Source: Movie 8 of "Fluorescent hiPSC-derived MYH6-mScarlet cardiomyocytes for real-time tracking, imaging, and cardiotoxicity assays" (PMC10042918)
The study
The authors used CRISPR-Cas9 to knock the red fluorescent protein mScarlet into the cardiac gene MYH6 (alpha myosin heavy chain) of a human induced pluripotent stem cell line, so that cardiomyocytes made from it are red. They test the line for tracking cells, for comparing biomaterials and for drug testing.

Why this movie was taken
It is one of a set following live reporter cardiomyocytes in five drugs with known cardiac side effects, or in vehicle. Here the drug is astemizole, 20 µM (printed in the frames), an antihistamine. Single panel, apparently 2D culture, automated live imaging at 37 °C. Red is mScarlet, made in cardiomyocytes; it was designed to separate from MYH6 through a 2A peptide, but much of it stays fused to the myosin. Other cell types and nuclei are not labelled. The printed clock runs from 0 to 120 hours; the interval is not stated. No scale bar is seen in the frames shown.

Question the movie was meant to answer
Do the shape, contacts and red fluorescence of the cardiomyocytes change during exposure to astemizole, and if so how and when?

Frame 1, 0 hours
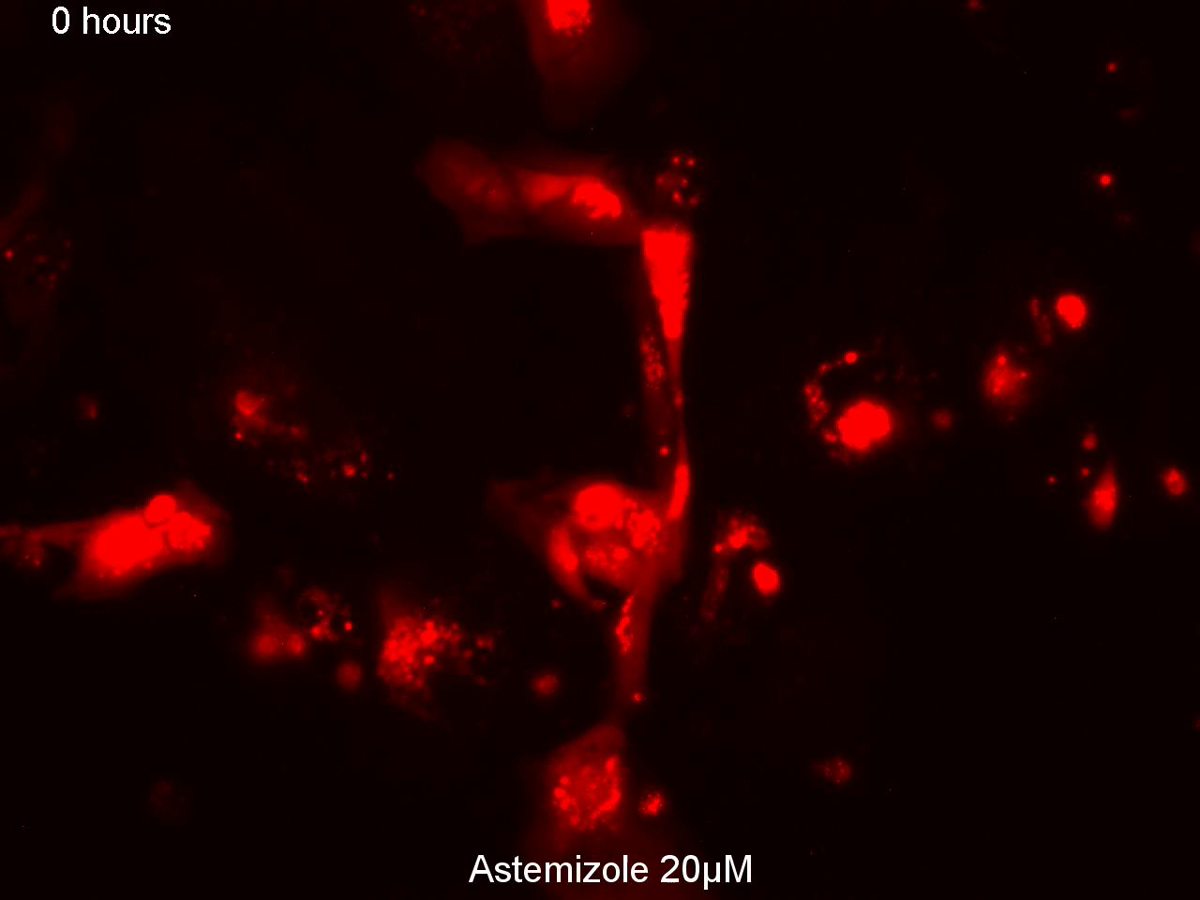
These are human cardiomyocytes made from iPS cells, and they report their own identity: the MYH6 promoter drives alpha myosin heavy chain, the motor of the sarcomere's thick filaments, together with mScarlet. Normally, action potentials admit calcium, myosin pulls on actin, and neighbours joined by adhesive and gap junctions beat together. Astemizole is known to block the hERG potassium channel at nanomolar doses, delaying repolarization; 20 µM is far above that, so general toxicity is plausible. As a lipophilic weak base, it may also accumulate in lysosomes.

At time zero the labelled cardiomyocytes are sparse. Several form a chain, with a strongly labelled wedge-shaped cell tapering into a thin process that reaches a cluster below, so at least some appear to be in contact. The wedge's toothed edge may reflect myosin-bound reporter in myofibrils, while the dim, even signal in flatter cells fits free mScarlet. Many cells also hold bright puncta, possibly lysosomes, where acid-tolerant mScarlet can persist, or protein aggregates.

Compact, rounded bodies, probably poorly attached or dying cells and fragments, are already present, so later rounding must be judged against this baseline. Dark areas may hold unlabelled cells, and one still frame cannot show beating.

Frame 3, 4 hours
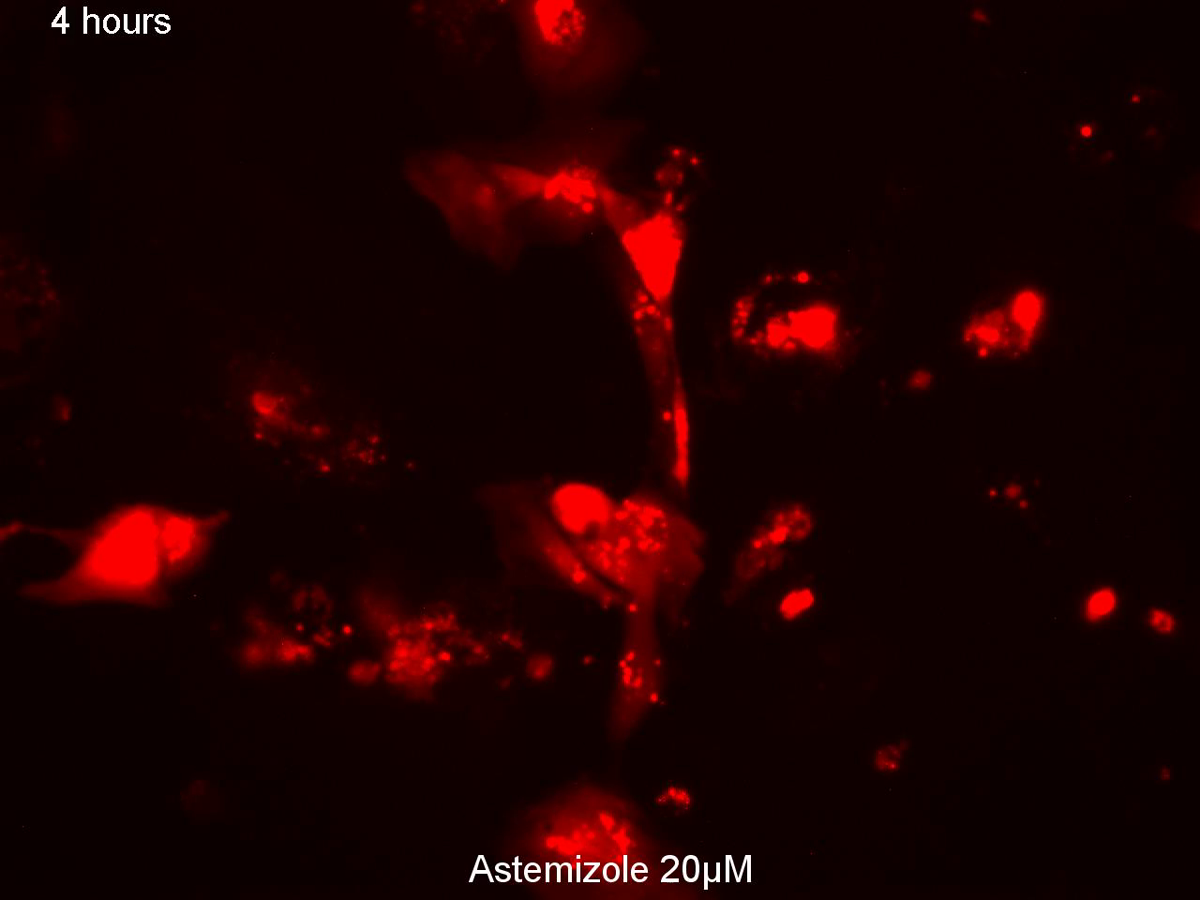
Over the first four hours the cardiomyocytes remodel and shift but mostly survive, with no general loss of mScarlet. The wedge-shaped cell shortens into a compact triangle and its toothed edge is no longer clear, as if it had pulled in part of its long process. Below the central cluster, the labelled process no longer visibly reaches the lowest cell, which has moved away, so that contact has probably been lost. Retraction under tension, weakened adhesion or ordinary motility could each explain this.

To the right of the chain, a compact cell and its arc of puncta travel together, while other bodies move in different directions and cells to the left barely shift. Stage drift alone cannot explain that; unlabelled neighbours may be carrying them.

In two upper cells, bright patches now resolve into separate puncta. Astemizole-loaded lysosomes are possible, but focus may contribute, and cells in the study's vehicle movie also hold bright puncta and reshape over these hours, so none of this can be pinned on the drug.

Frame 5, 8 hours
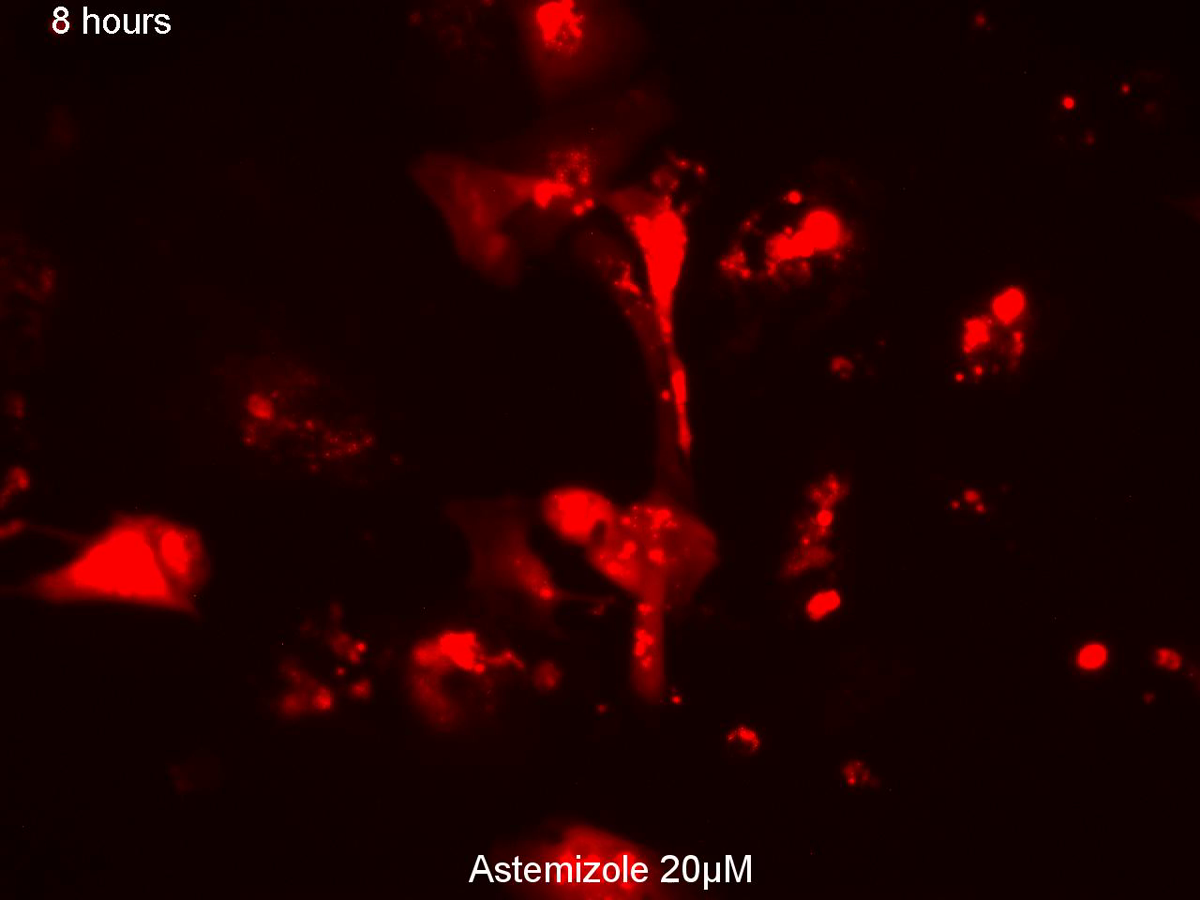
The cardiomyocytes are still alive enough to remodel, but some contacts between them are loosening. The wedge-shaped cell lengthens again, its tapered end reaching back toward the spindle-shaped segment below. Its earlier shortening therefore looks reversible, more like motility or changing tension than the start of collapse. The dim, elongated cell beside it bows away and opens a gap between them, yet still reaches the central cluster.

In that cluster, the flat cell on the left draws away from its granular neighbour and leaves a thin strand, probably a retraction fibre still held at an adhesion. Contractile pull or weakened junctions could do this. The granular cell now shows fewer, larger puncta, which might mean vesicles are fusing or swelling, though focus could contribute: puncta in the topmost cell blur back together.

At lower left, a spread granular cell compacts, a possible early sign of stress. mScarlet persists overall, so there is no widespread lysis, and nothing here yet separates drug effect from ordinary turnover.

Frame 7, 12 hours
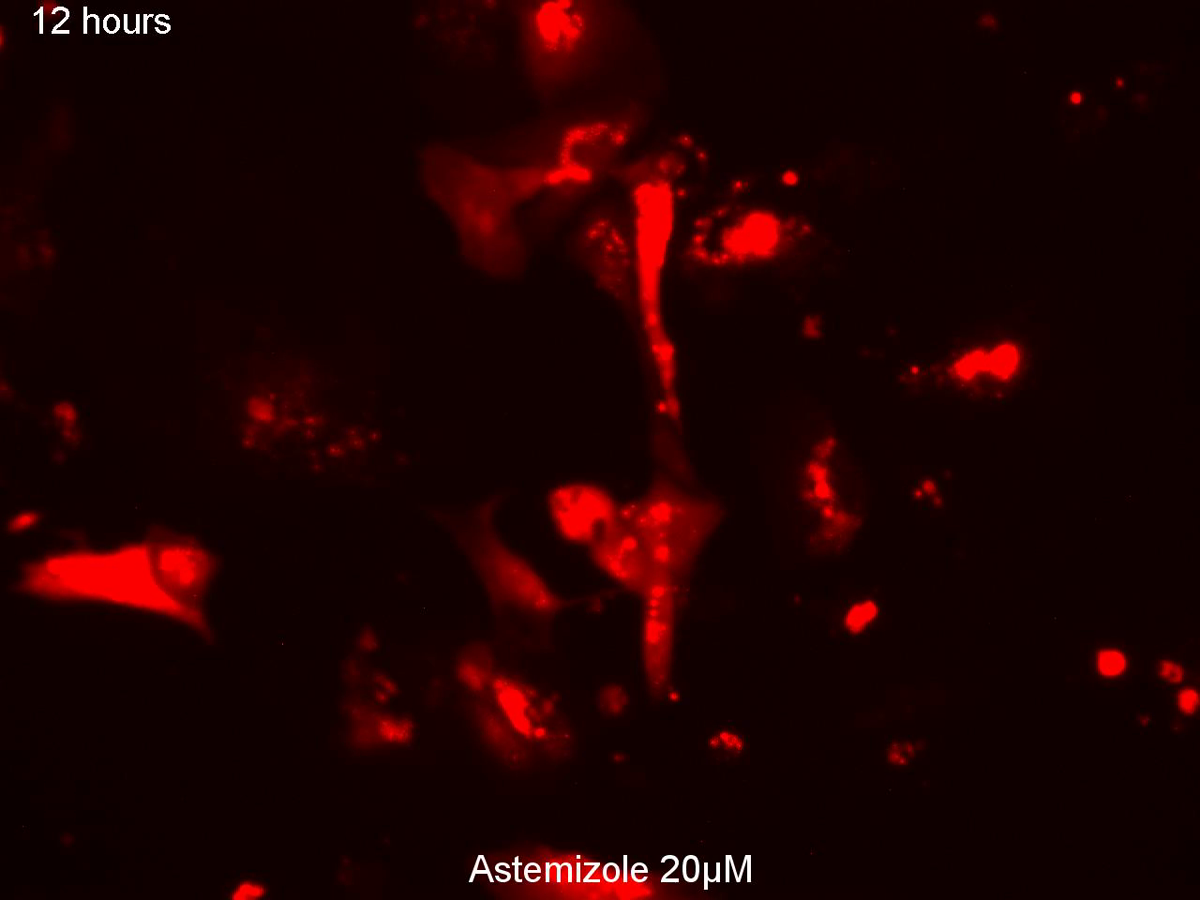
The cardiomyocytes are under tension but still attached, and the main chain holds. The wedge-shaped cell narrows into a rod whose tail now runs into the bright spindle-shaped segment, which had been a separate piece below it. The dim cell that had bowed away lies along the rod again in its lower half, though its granular upper body is still set apart. The gap is therefore closing, which weakens the idea of progressive contact loss. In the central cluster, the granular cell's bulging edge becomes a pointed, concave outline, and the flat cell on its left thins to a spindle, its strand still attached. Actomyosin pulling between remaining adhesions would give these shapes, though the cells may also be losing spread area.

In the upper granular cell, puncta gather into an arc around a dark oval, probably the nucleus or a large vacuole; perinuclear lysosomes would fit. The process below the cluster shows transverse bands, perhaps myofibrils or stacked vesicles.

To the right, a granular pair compacts into a dumbbell, possibly stress. mScarlet persists, so most labelled cells probably remain intact.

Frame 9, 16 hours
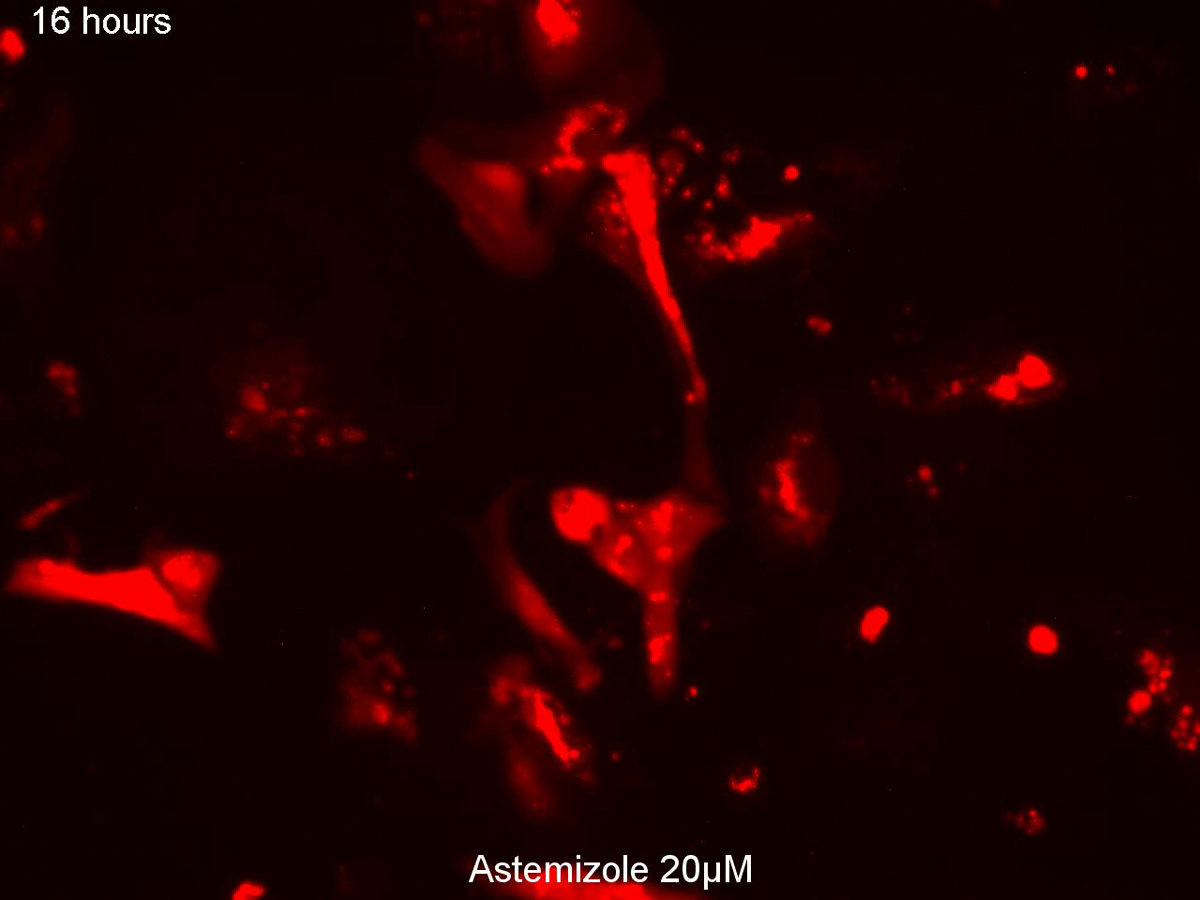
The cardiomyocytes are still alive and pulling on one another, and the main chain stretches without breaking. The wedge-shaped cell leans and thins into a tail that has taken in the bright segment below it. The tail ends against a dim spindle segment, which appears to be the lower part of the dim cell beside it and now anchors at the central cluster's right corner. That dim cell's granular upper body also closes onto the rod, so the earlier gap was reversible. Sustained actomyosin tension or migration of the upper cell could produce the stretch. On the cluster's left, the flat cell lengthens and shifts downward, and its fine strand is no longer visible, so that adhesion has probably let go.

Below the cluster, the regular bands give way to fewer, larger patches; such rapid rearrangement favours vesicles or aggregates over myofibrils. In the cell right of the cluster, puncta remain gathered inside a faintly labelled oval body.

The compact granular cell beside the chain's top opens into an irregular, pointed form, so its rounding was not terminal. The dumbbell resolves into two rounded bodies trailing puncta, perhaps stress or debris carried by an unlabelled cell. No widespread loss of mScarlet accompanies these changes.

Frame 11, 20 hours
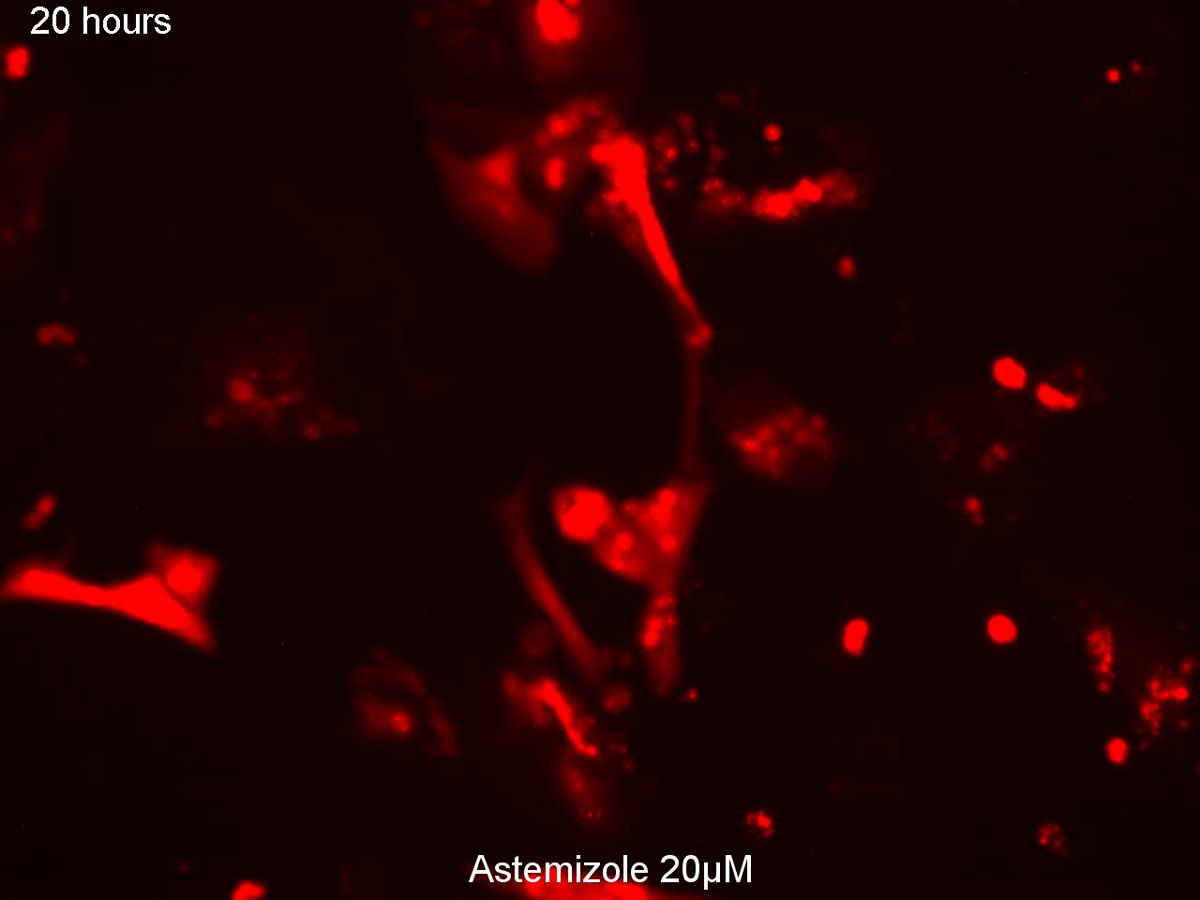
The chain of cardiomyocytes stays connected while its tension shifts. The wedge-shaped cell's tail draws up and ends in a small knob, and the dim spindle segment below lengthens and thins to follow it. The cluster's right corner is drawn upward into line with that segment, as expected if adhesions there still bear load. Actomyosin shortening of the upper cell could do this; whether the pair remains electrically coupled cannot be seen. Left of the cluster, the flat cell narrows further into a thin, curved spindle, and the bright lower-left cell develops a waist, so both are probably losing spread area.

In the cell right of the cluster, the compact row of puncta disperses as its faint body shifts toward the chain. Vesicle redistribution is likely, though softer focus contributes. The former dumbbell's two bodies separate from each other and from their trailing puncta, which argues against a single carrier cell. mScarlet still shows no general loss.

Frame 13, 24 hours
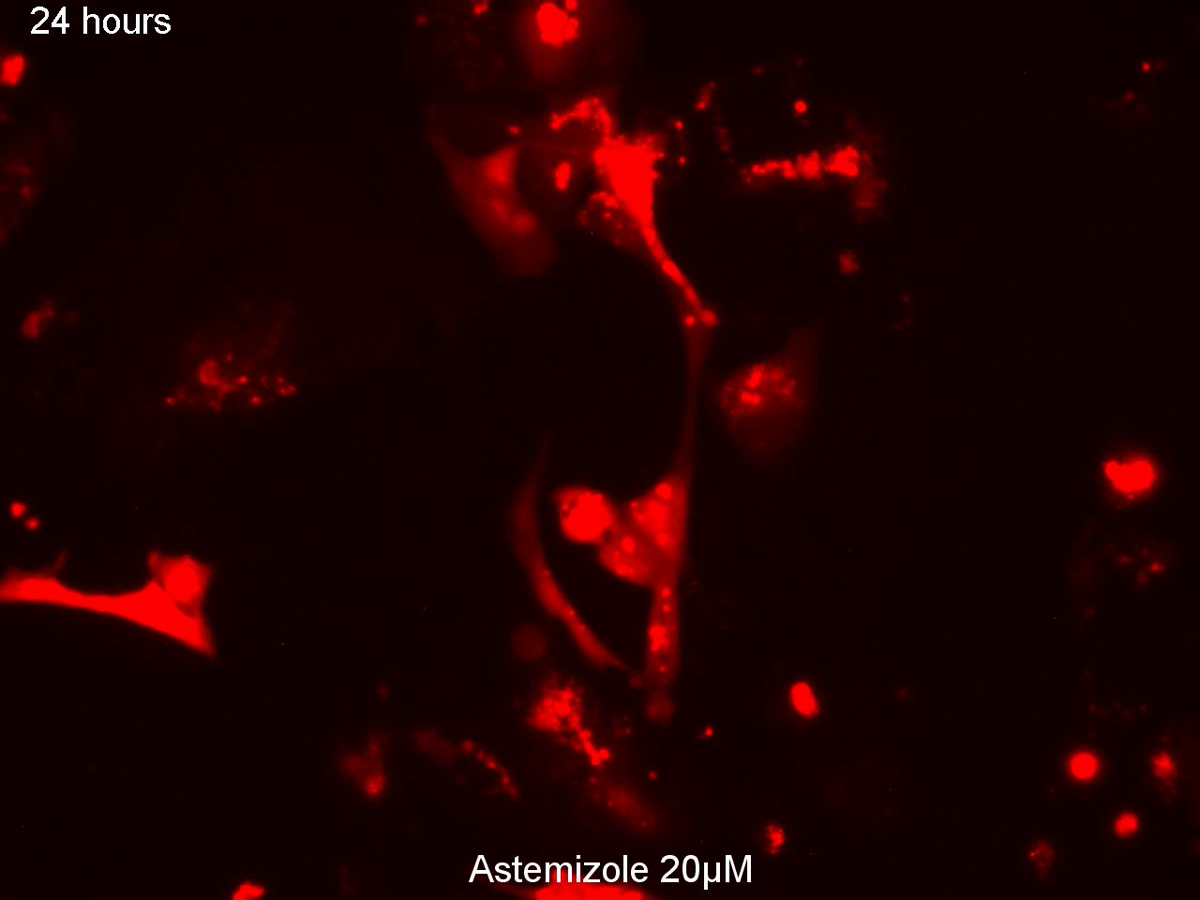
The connected cardiomyocytes remain under tension without collapsing, while the compact bodies beside them stay mobile. The wedge-shaped cell gathers its bulk into a broad head above a thinner, bent tail, yet its knob still meets the dim spindle segment. That segment, the cluster's right edge and the process below now form one nearly straight line, as a load-bearing path would if actomyosin pull continued. The curved spindle cell on the left bends further, and its lower end draws close to the base of that process; contact is possible but not resolved.

The granular cell right of the chain shows a larger faint body, with puncta gathered at one side, so it is spreading or flattening rather than rounding up. Many puncta look finer here and in the lower granular cell, but sharper focus explains part of this.

Farther right, compact bodies relocate widely, and a bright two-lobed one appears, probably from two meeting, though four-hour gaps leave identities uncertain. Loose attachment or transport by unlabelled cells fits. At one day, mScarlet shows no general loss.

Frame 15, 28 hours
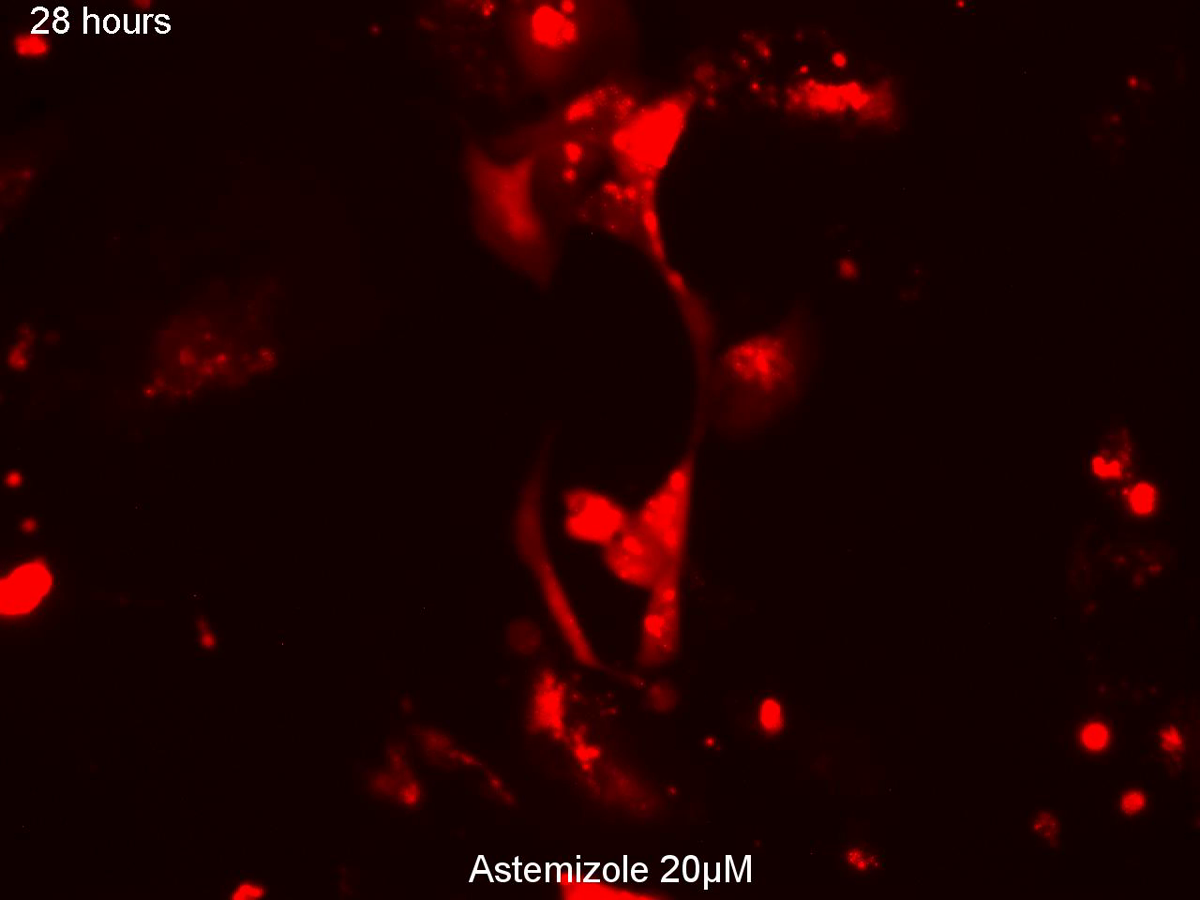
One strongly labelled cardiomyocyte unit has lost its hold on the substrate, the first abrupt collapse in this field. At lower left, the long waisted cell and the polygonal neighbour at its end are replaced by a single compact mass at the field's edge, with a small tailed remnant near their former anchor. Actomyosin tension outlasting adhesion would produce such recoil, leaving a torn fragment; the earlier waist fits that strain. The neighbour was probably dragged along, but its fate is unresolved. The mass keeps its mScarlet, so this is detachment or rounding, not lysis; death is possible but unproven.

The main chain survives, though its straight load path now bows toward the granular cell on its right and appears to touch it, suggesting slackening or a new lateral attachment. The curved spindle cell's lower tip retracts, leaving a fine strand toward a small round body, so an attachment there is likely. Farther right, the two-lobed body separates into two, evidence against stable fusion. The study's single vehicle field shows no such collapse by this time, but one event is too few to attribute to astemizole.

